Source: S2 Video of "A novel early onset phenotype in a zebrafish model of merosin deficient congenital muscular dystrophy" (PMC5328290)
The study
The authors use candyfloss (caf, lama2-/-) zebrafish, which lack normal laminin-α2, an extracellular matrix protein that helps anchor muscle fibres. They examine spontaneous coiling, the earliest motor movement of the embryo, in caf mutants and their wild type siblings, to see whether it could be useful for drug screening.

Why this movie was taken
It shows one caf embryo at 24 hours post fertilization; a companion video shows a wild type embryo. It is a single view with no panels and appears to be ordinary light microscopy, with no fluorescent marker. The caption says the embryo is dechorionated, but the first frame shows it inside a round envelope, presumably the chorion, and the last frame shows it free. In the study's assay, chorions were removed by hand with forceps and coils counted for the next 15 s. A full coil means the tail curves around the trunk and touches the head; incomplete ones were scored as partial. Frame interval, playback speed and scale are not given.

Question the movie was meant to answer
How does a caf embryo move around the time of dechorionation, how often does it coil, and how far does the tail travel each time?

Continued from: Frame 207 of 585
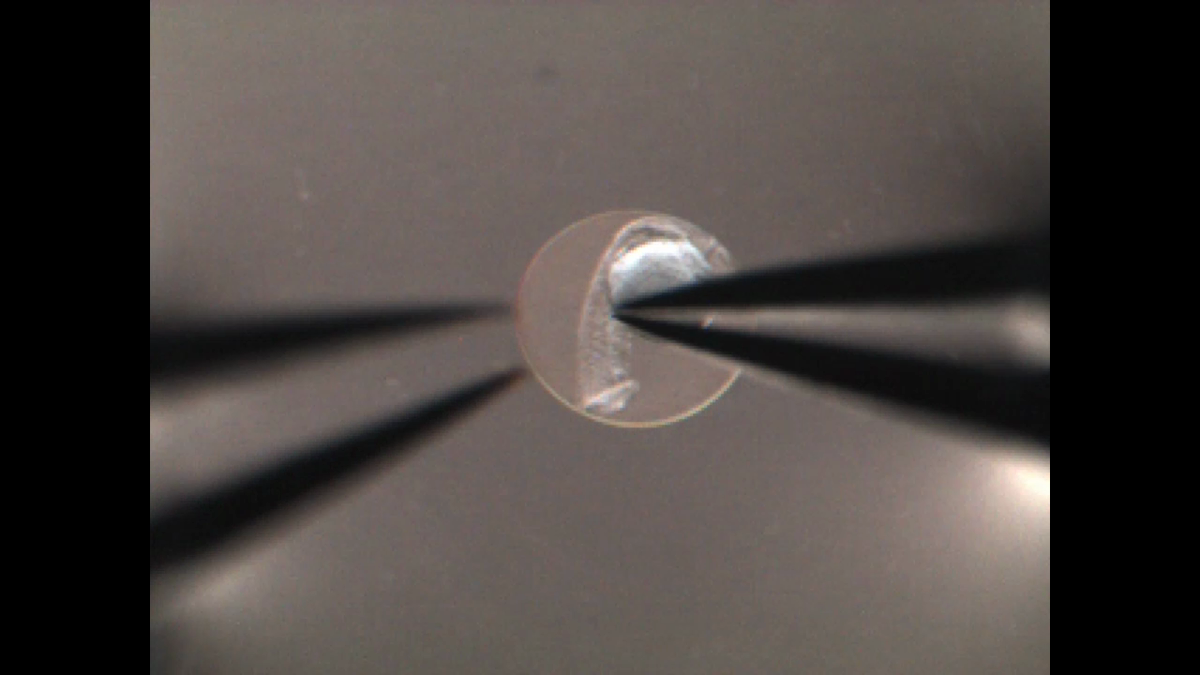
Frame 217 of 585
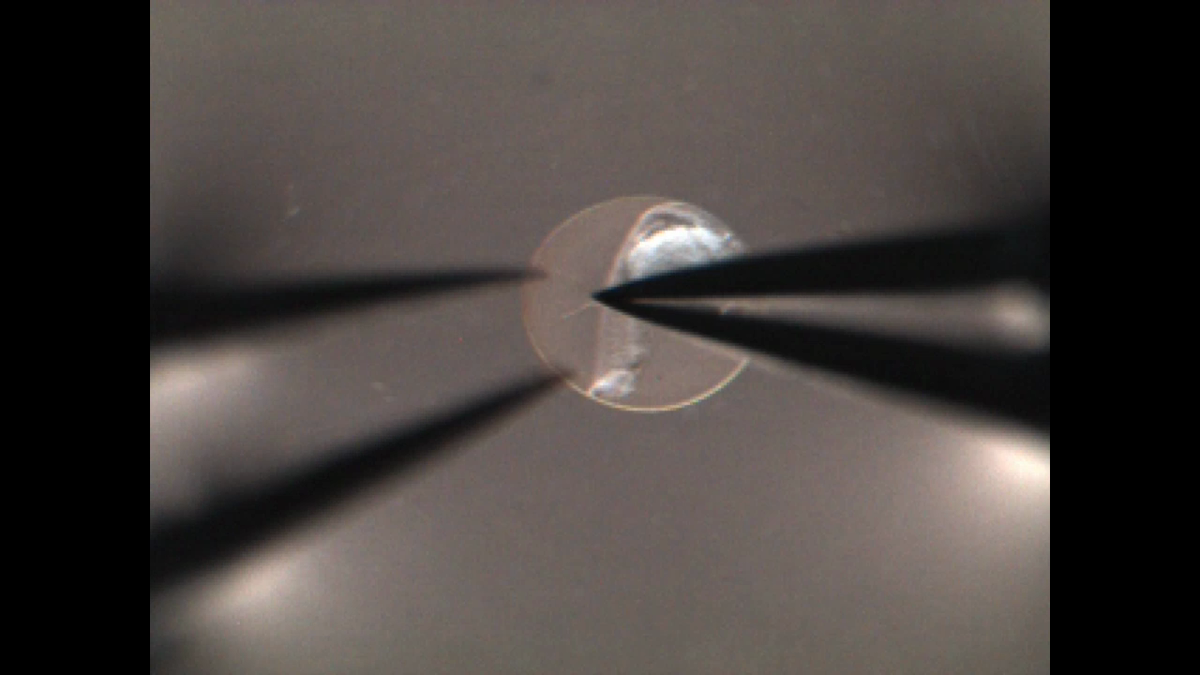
The chorion is probably now held as a pinched fold: a fine line runs from the closed forceps tips across the envelope, as a crease would in a thin coat under tension. This supports the earlier guess of a gripped fold, although a small tear starting at the tips could look similar. The envelope otherwise stays round with no escaping tissue, so any opening has not released the embryo. The second pair of forceps backs off, then returns to overlap the opposite margin, probably seeking a counter-grip to pull the coat apart.

The caf embryo rolls slightly as the envelope is moved. Its trunk looks narrower and the tips now cross it, but the tail keeps its short, tucked end and makes no sweep and return. Pressure through the coat has therefore evoked no visible coil, even with the tips over the trunk. Whether they reach the skin is unclear, so touch responsiveness and muscle force remain untested.

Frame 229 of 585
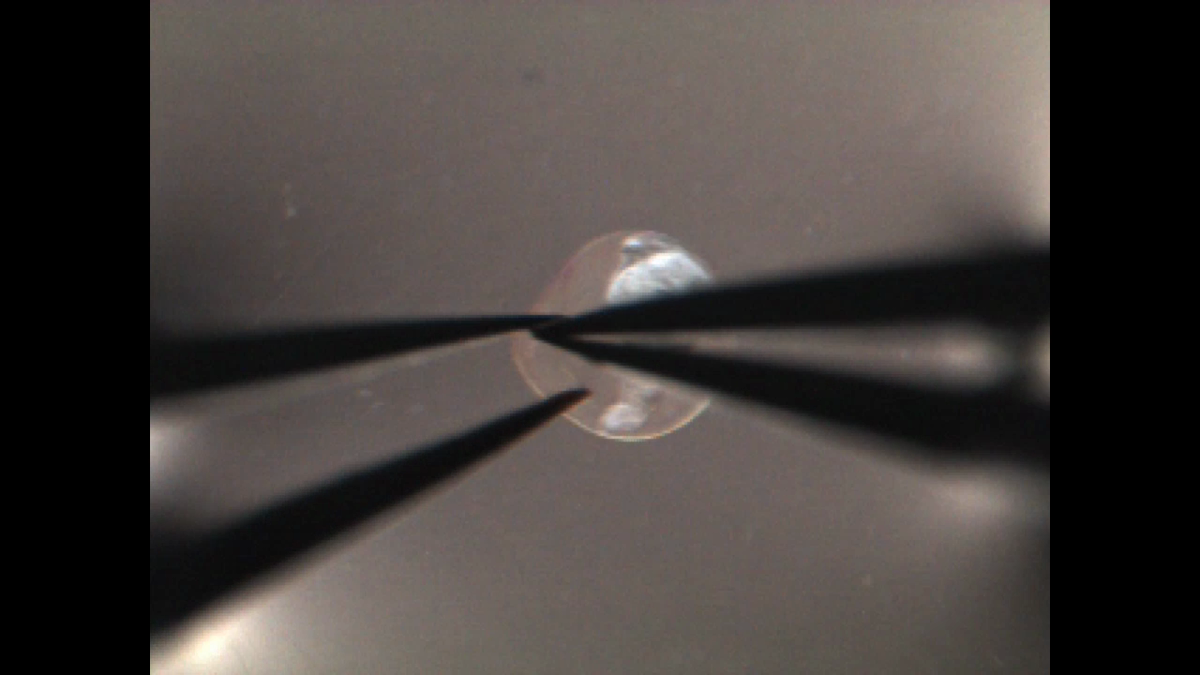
The chorion is now probably being held for a two-sided pull: the second pair of forceps advances until one of its tips meets the closed first pair at the envelope's margin. The chorion and the first pair briefly blur together while the second stays sharp, as if they had moved out of focus as a unit, which supports the idea that the coat is gripped. By the end the envelope is slightly narrower and flatter beside the meeting tips, consistent with a tough protein coat stretching under load. Its outline is still continuous and nothing escapes, so it has not clearly torn.

The caf embryo tilts as the coat is pulled, with the head end changing aspect at the same time. The yolk keeps its smooth border and the tail end stays tucked, with no sweep toward the head and return. This is probably passive rolling, although the instruments hide much of the trunk by the end, so a weak twitch there could be missed. Neither the motor circuit's response nor muscle force has been revealed.

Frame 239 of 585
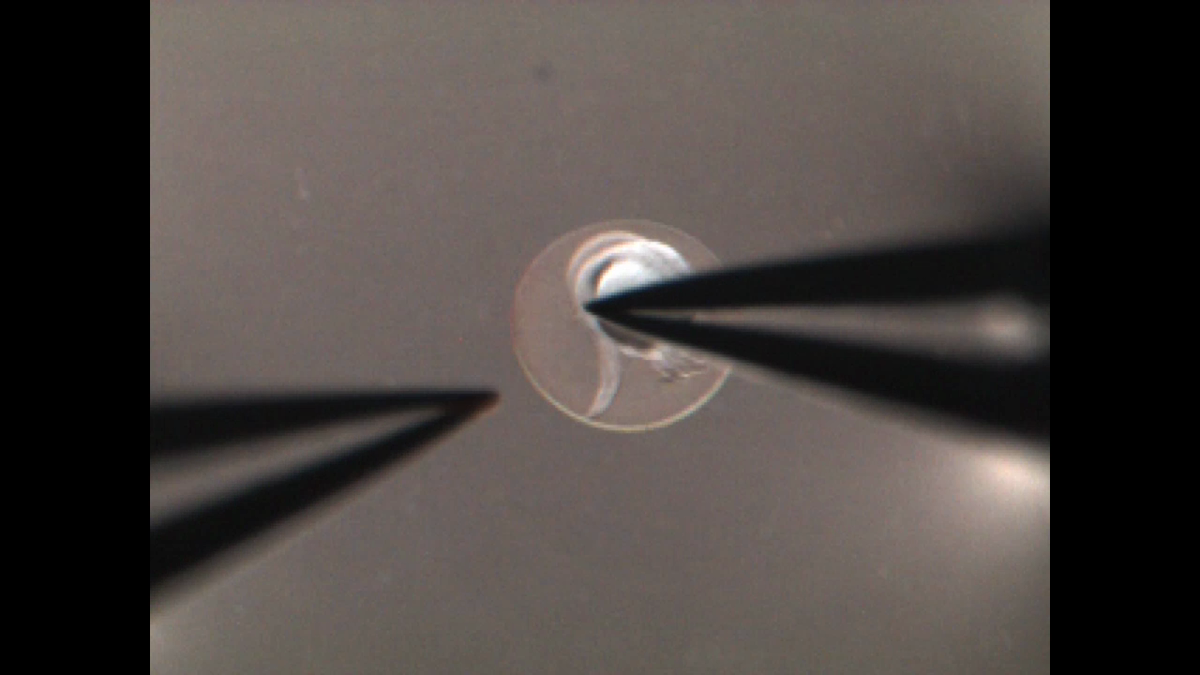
The chorion escapes the two-sided pull without tearing. It jumps toward the second pair of forceps and snaps back beside the first pair within a few frames, so quickly that one frame shows it in two places. That recoil to the same spot fits a tough, elastic coat that slipped from the second grip while the first still held it, although the first pair may only lie across it. The second pair then closes, touches the envelope next to the tail and backs off.

The caf embryo moves inside the envelope just after this. It has settled back into its folded posture with the chorion at rest; then, within about four frames, its trunk arches around the yolk and the tail, which looked like a short tucked tip, becomes a slender curved process reaching toward the chorion wall. The yolk and head change aspect too, so fluid still swirling from the jump could have rolled the body. An active bend, perhaps excited by the nearby touch, is at least as likely, because the movement starts after the envelope has stopped. The tail points away from the head, so this is not yet a recognizable coil.

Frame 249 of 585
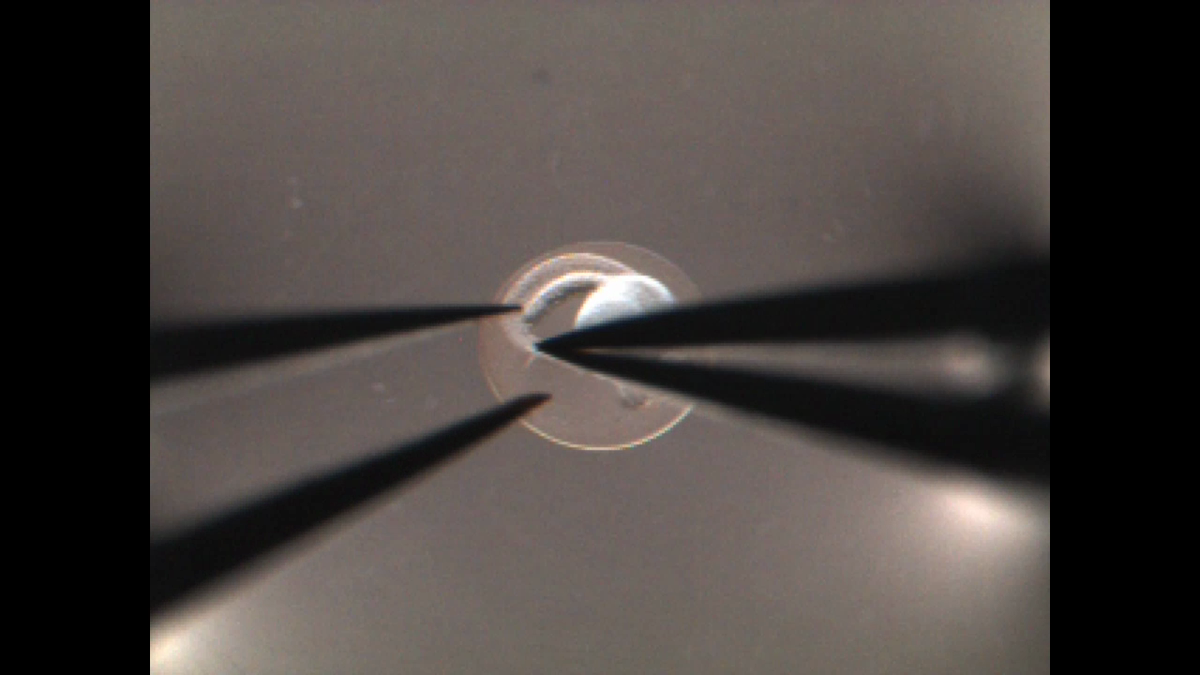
The caf embryo probably makes its first clear active movement: the slender tail that reached toward the chorion wall is gone from that space within a couple of frames, while the yolk and arched trunk barely change. Passive rolling should have turned them all together, so one-sided contraction, or relaxation from one, fits better. This also favours an active origin for the tail's extension just before; extension and withdrawal may be two phases of one twitch, spontaneous or touch-evoked. Its end point lies behind the forceps, so contact with the head, and hence full or partial coiling, cannot be scored.

The trunk then opens more slowly into a broader arch, widening the gap beside the yolk as the chorion is moved. This is probably rolling, perhaps with some muscle relaxation. The second pair of forceps opens and straddles the still-round chorion. If the twitch was active, caf muscle can bend the tail, but its strength and fibre attachment remain unmeasured.

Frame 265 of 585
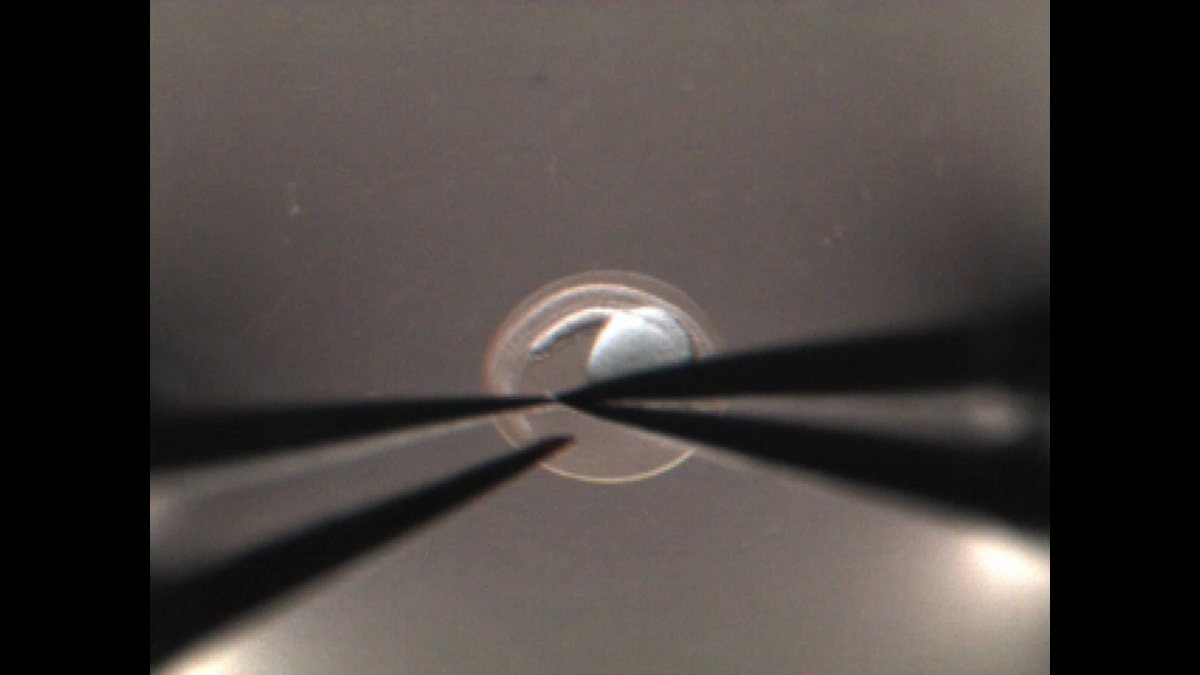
The caf embryo's tail returns to an extended position along the chorion wall within the first few frames, while its yolk and anterior trunk barely move. After the equally fast withdrawal seen earlier, this local return strengthens the case for an active twitch: muscle on one side shortens, bends the tail, then relaxes, and the passive stiffness of the notochord and trunk probably helps straighten it. A new viewing angle alone should have changed the yolk too. The forceps hid the peak, so full or partial coiling still cannot be scored, nor can spontaneous firing be separated from a touch response.

The tail then stays along the wall with no second sweep. The trunk arch broadens more slowly and a bright rod, probably the yolk extension, stands out beneath it as chorion and instruments shift together, which fits passive rolling. The chorion, now probably gripped where the tips meet, becomes slightly oval but shows no tear. The twitch shows that some force reaches the tail, not that fibre anchorage is normal.

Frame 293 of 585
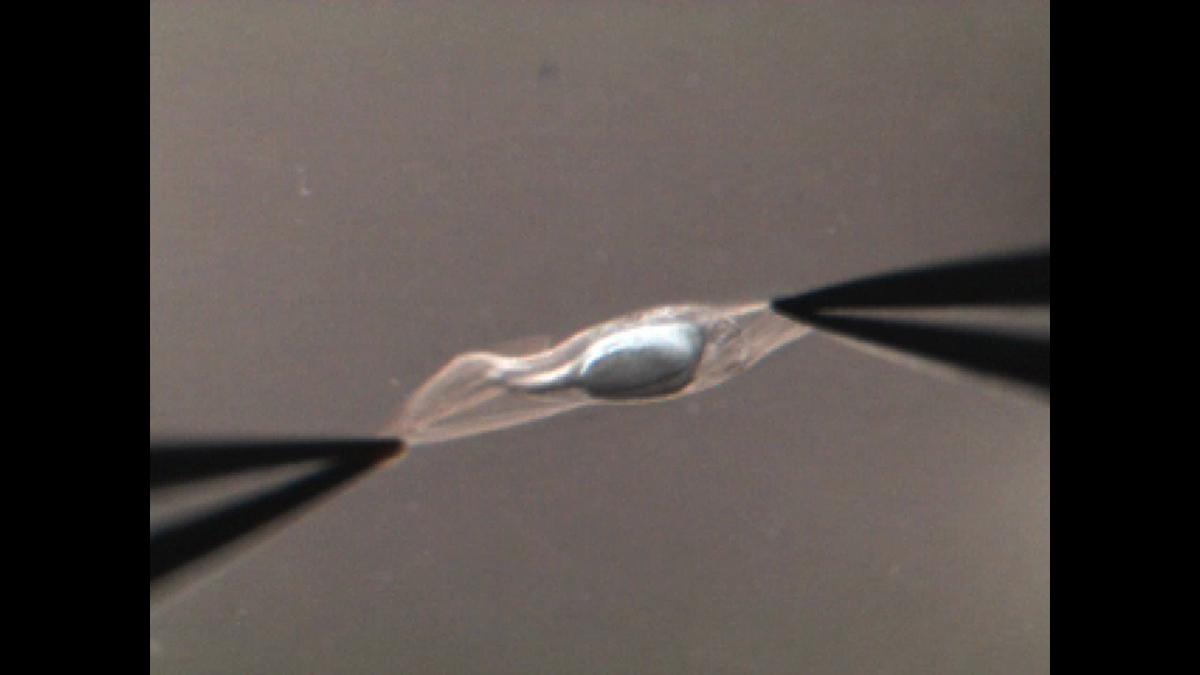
The chorion has finally failed as a rigid capsule and now wraps the caf embryo as a taut, narrow sleeve. The two grips meet at nearly the same place, then part. Almost at once the yolk and most of the body slip past the grips to the other side of the envelope, within about two frames, leaving part of the body, probably trunk or tail, in a separate lobe. A notch then divides the coat between the grips and it collapses lengthwise, so it has probably torn there and lost its cushioning fluid, although the opening itself is not resolved. Both ends stay firmly held, confirming that the coat is now gripped.

As the fluid space disappears, the sleeve squeezes the embryo directly. The yolk looks lumpy for a time where the folded body crosses it, then elongates, with no visible leak, as a soft, membrane-bound cell can. The tail first bunches beside the yolk, then is drawn out along the sleeve. A coil could contribute to the bunching, but the tail follows the pull and compression probably dominates. This handling should strongly excite touch-sensitive neurons, but it also restrains movement, so neither coil amplitude nor fibre anchorage can be judged yet.

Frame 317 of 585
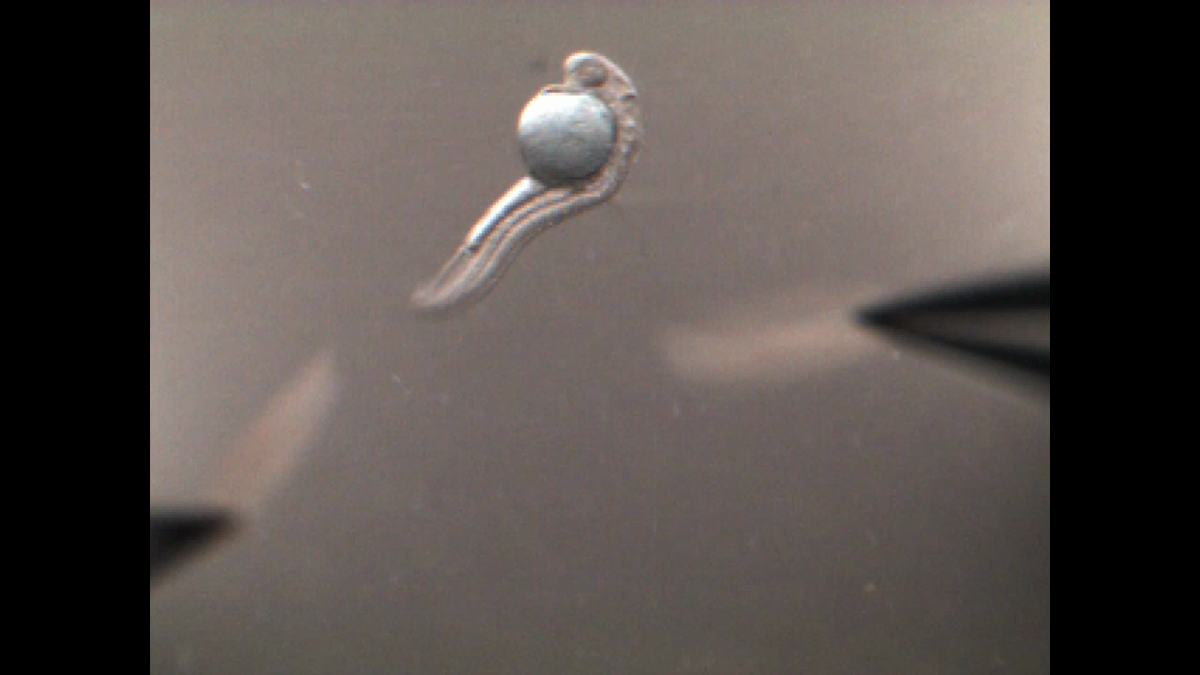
The caf embryo is finally free: the chorion splits, and each pair of forceps carries off a fragment. The head comes out first, then the tail slips from the opposite sleeve, which supports the earlier inference of a tear between the grips. The yolk rounds up while the sleeve is still being stretched and shows no visible leak, so its elongation was reversible squeezing. Tension in the yolk cell's cortex and covering epithelium probably drives this recovery.

The tail then probably makes a brief active bend. It keeps curving for about three frames after it has left the sleeve, until its end is sharply hooked beside the yolk extension, and then swings back and straightens within about two frames. Elastic recoil alone should have straightened a freed tail at once, although drag from the withdrawing sleeve could contribute. The tail never approaches the head, so this is at most a partial coil, and the rough release may well have evoked it through touch-sensitive neurons. Head, yolk extension and trunk look grossly intact, but fibre attachments are not resolved. With confinement gone, later bends can test caf motor output.

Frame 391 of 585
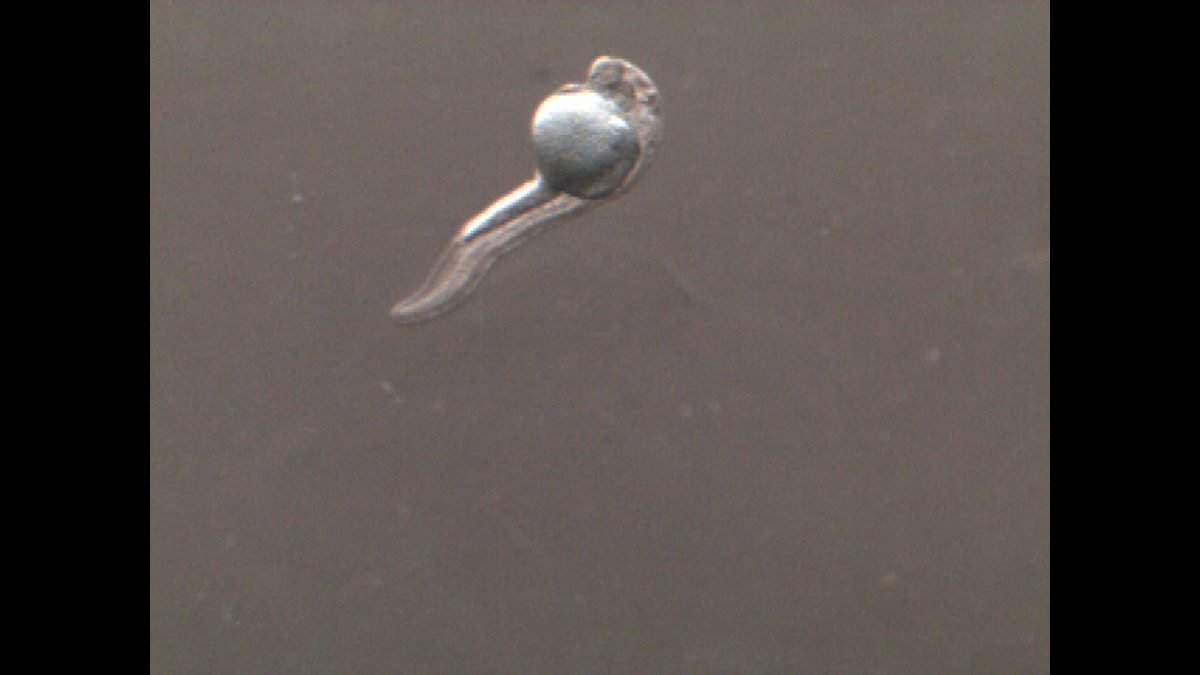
The freed caf embryo makes two clear partial bends in quick succession, and probably a third, weaker one, but no full coil. In each of the first two the tail swings away from its extended line, shortens and narrows while the head dips against the yolk; then both return. Each takes about eight to ten frames out and back, and the tail tip travels only about two thirds of a yolk diameter, staying well short of the head. The third movement dips the head and tilts the tail with hardly any shortening, lingers, then ends in a quick return.

No forceps are in view and specks on the dish stay put, so repeated active contraction fits better than towing or leftover swirl. The embryo lies mostly on its side, so a one-sided bend lifts head and tail together toward or away from the viewer, which would foreshorten both ends as seen. Foreshortening therefore hides some of the true travel.

Afterward the tail stays extended with small tilts. The circuit evidently fires and the muscle can bend the tail repeatedly. The small amplitude could reflect weak motor drive or poor force transmission through laminin-α2-deficient attachments, and the closeness to release leaves a touch response possible.

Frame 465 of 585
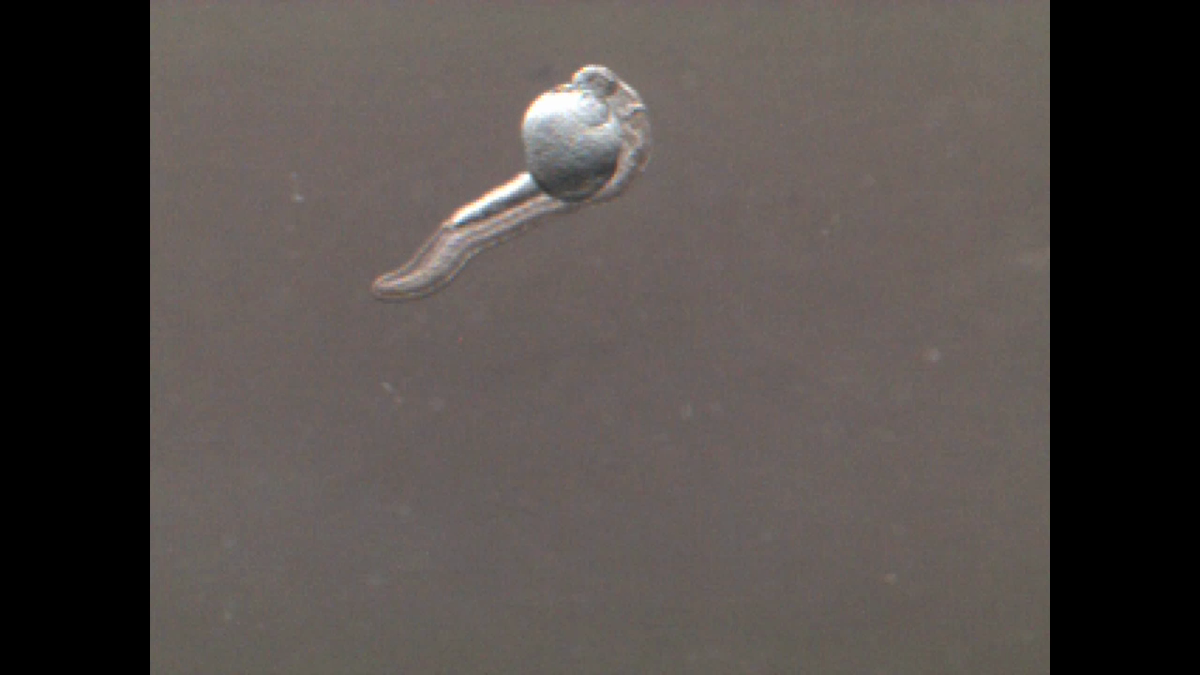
The caf embryo makes no coil or tail sweep here, only small shifts. Soon after the start its head dips slightly and the tail tilts within a couple of frames, and both return several frames later; a second small step partway through is not reversed at once. The tail hardly shortens in either, so a feeble contraction and a passive rocking of the resting body both remain possible. Debris on the dish stays put, so the embryo itself turned.

Near the end the change is larger and mainly anterior. Within several frames the head turns in closer over the yolk, and a rounded outline, probably an eye, comes to lie against the yolk, while the tail stays extended. The new posture is then held rather than released. In wild type embryos a coiling contraction is brief and carries the tail with it, so a roll that brings the head over the yolk is the better reading, although a weak trunk contraction could have started it.

The motor circuit is probably between bursts or driving only movements too small to score. Without a time scale the pause cannot be turned into a coiling rate.

